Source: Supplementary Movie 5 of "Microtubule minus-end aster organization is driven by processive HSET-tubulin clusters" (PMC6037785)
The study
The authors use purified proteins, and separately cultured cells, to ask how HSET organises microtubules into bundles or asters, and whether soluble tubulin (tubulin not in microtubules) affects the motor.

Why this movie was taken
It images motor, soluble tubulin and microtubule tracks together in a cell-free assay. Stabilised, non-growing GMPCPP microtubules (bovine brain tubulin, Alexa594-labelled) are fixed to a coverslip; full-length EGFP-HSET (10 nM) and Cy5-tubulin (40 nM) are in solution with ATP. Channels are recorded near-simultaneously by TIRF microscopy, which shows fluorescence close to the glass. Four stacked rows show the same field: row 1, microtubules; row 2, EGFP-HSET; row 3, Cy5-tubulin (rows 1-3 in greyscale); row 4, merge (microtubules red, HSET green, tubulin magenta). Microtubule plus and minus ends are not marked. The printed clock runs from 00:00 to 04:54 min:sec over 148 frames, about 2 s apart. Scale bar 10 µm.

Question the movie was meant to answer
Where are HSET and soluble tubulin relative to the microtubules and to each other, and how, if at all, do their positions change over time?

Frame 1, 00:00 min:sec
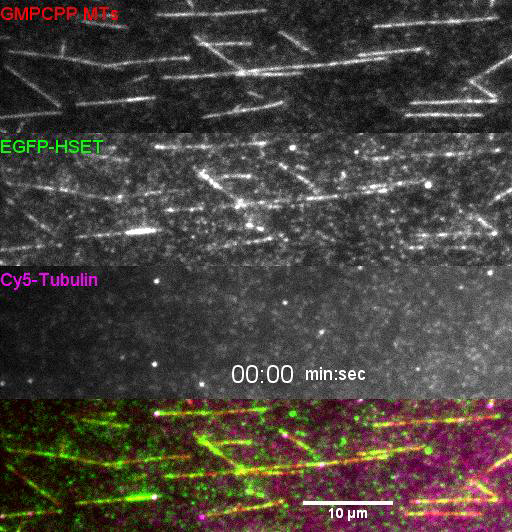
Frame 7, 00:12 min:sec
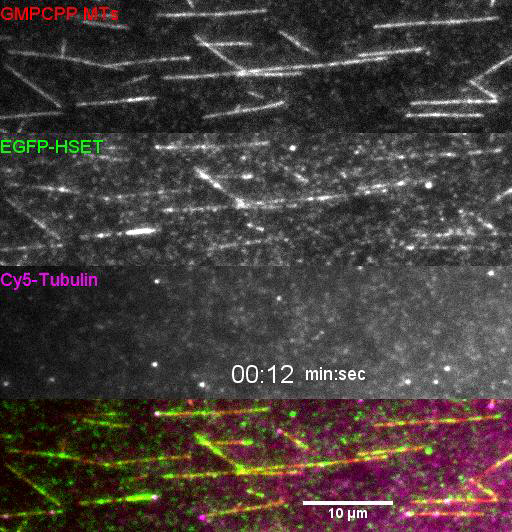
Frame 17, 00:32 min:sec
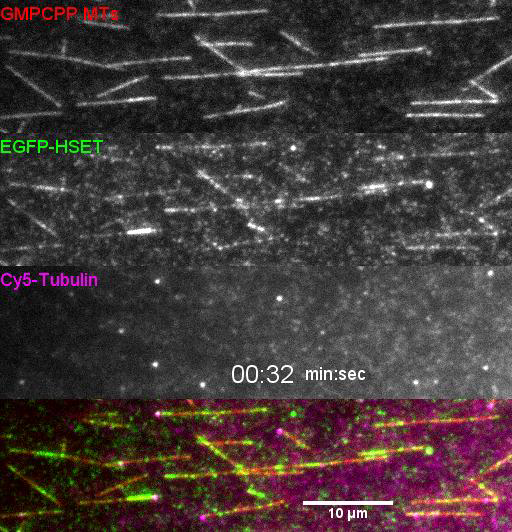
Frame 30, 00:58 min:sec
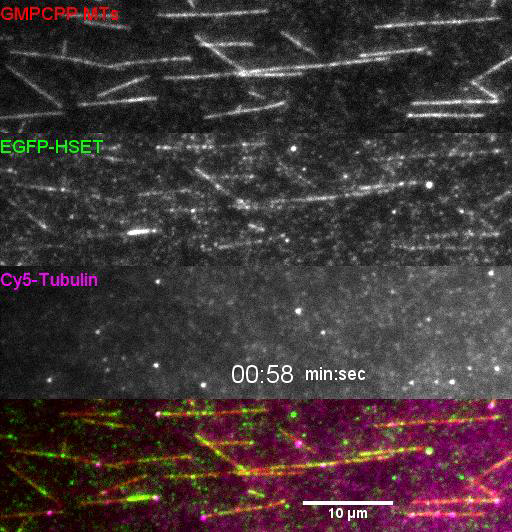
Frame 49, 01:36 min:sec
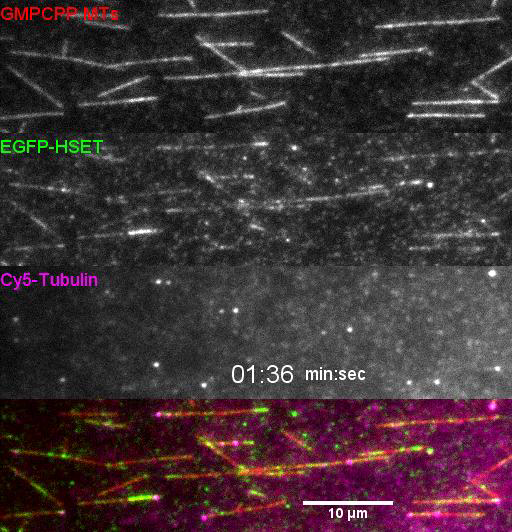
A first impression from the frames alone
Soluble tubulin rides as cargo: puncta land, run one way for micrometres and collect at one end of a track. Seen: tubulin puncta land on the fixed tracks and run at about 0.1-0.3 µm/s, the longest for about 9-10 µm. All clear runs on a given microtubule go the same way, and arrivals join end clusters. A distinct HSET spot accompanies the cargo in a few runs (frames 7-16 far left, 107-108 at the junction). Known: single kinesin-14 dimers are usually non-processive. Inference: tubulin, or a small tubulin cluster, may join several HSET dimers into a processive unit, so it would activate transport as well as being carried. This movie has no tubulin-free or ATP-free comparison.

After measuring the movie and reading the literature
Motor carries tubulin clumps to microtubule ends
In this cell-free test, small clumps of free tubulin ride with the motor HSET along fixed microtubules, in one direction per track in all 30 stretches measured, and several gather at one end; this is the result the source paper itself reports.

What could not be tested comes first. This movie has no tubulin-free or ATP-free control and no end marks, so cause, ATP dependence and polarity rest on the paper. One observation goes against its strict wording: a single HSET spot runs about 2 µm with no visible tubulin.

The observation itself holds. After drift correction, kymographs show plain diagonal tubulin tracks. Thirty eye-picked segments on 16 paths had a median speed of 0.20 µm/s and reached 9.7 µm. All seven paths with more than one segment were one-way, 21 of 21 segments; an automatic scan put 56 of 58 hits in the majority direction, one of the two exceptions being a jittering particle. Different paths ran opposite ways, which excludes flow. Of nine arrivals at ends, five clearly raised the tubulin signal, one weakly, three not. So arrivals often, not always, join end clusters.

HSET accompanies cargo more often than the first reader could see: raised in 29 of 30 segments, 20 of them beyond a time-shifted null; the other ten are not individually convincing. HSET motion hits with tubulin go the tubulin way in 11 of 12; those without show no preference.

The interpretation is supported mainly by other data. In Movie 4, one-way HSET signal stands far above shuffled data with tubulin at 10 and 20 nM HSET, not at 1 nM, and sits at or barely above it without tubulin, one microtubule each. Coupled HSET runs to ends in Movie 7 and Fig. 5. Figures 2 and 3 and Supplementary Figs 2 and 3 plot activation, tubulin speeds and runs, end dwelling, tail dependence and multi-molecule brightness. The text says HSET transports soluble tubulin to minus ends and cites this movie.

How clusters form is open. A reviewer favoured pre-existing tubulin aggregates, ultracentrifugation found none, and the paper leaves their precise nature undetermined. This movie cannot decide it. A later paper, opened, shows the same principle with CDK5RAP2 condensates.

Left over are the lone HSET run, for which dark or dim tubulin is a simple answer, and waits at one junction. Neither is more than one or two events. The finding is real, correctly read, and already the headline of its source.

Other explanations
1. Pre-existing tubulin aggregates or small microtubule fragments that collect several HSET motors (15-20% as the source of the bright cargo; this overlaps the best explanation, as motors still team up on tubulin). For: cargo is already bright when it first appears, and a reviewer favoured this. Against: ultracentrifugation of tubulin shows a dimer peak and brightness does not depend on nucleotide. Missing test: cluster growth from single molecules; cannot be run here.
2. Drift or flow (<1%). Against: drift is 4 px in 294 s while runs go left on some tracks and right on others.
3. Diffusion with end capture (<2% for the runs). For: one particle jitters back and forth. Against: straight tracks up to 9.7 µm, 21 of 21 one-way.
4. Chance overlap or bleed-through in the HSET channel (<3% for the pooled signal). Against: time-shifted null 0.02 and reversed null 0.08 against 0.92 observed; bright fixed tubulin clusters show little HSET above static background, e.g. lower left. Single weak runs may still be chance.
5. Contaminating minus-end motor (<2%). Against: no transport with tail-less HSET in the paper.

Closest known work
PMC6037785 (source; opened): same system, same movie, same claim, with the controls the reader asked for. Left as new: nothing in the main claim; only one HSET run without visible tubulin and the waits at one junction. PMC13159102 (2026; opened): CDK5RAP2 condensates cluster HSET, raise its processivity and travel to minus ends of polarity-marked microtubules; same principle, different cargo. PMC5216134 (KlpA) and PMC5852081 (OsKCH2): abstracts only, other processive kinesin-14s, no tubulin cargo.

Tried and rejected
Drift, flow and repeated frames: rejected. Chance HSET overlap as the pooled cause: rejected. HSET-only diagonal hits: most are near threshold and have no preferred direction (14 with, 11 against), so not counted as runs except the one visible in the kymograph. The first Movie 4 scan did not separate conditions because static signal was left in; repeated with static signal removed and a shuffled null. The 10 nM no-tubulin panel is partly saturated (about 10% of kymograph pixels). End-cluster peak brightness is near saturation, so integrated signal was used. A script failed on image format.

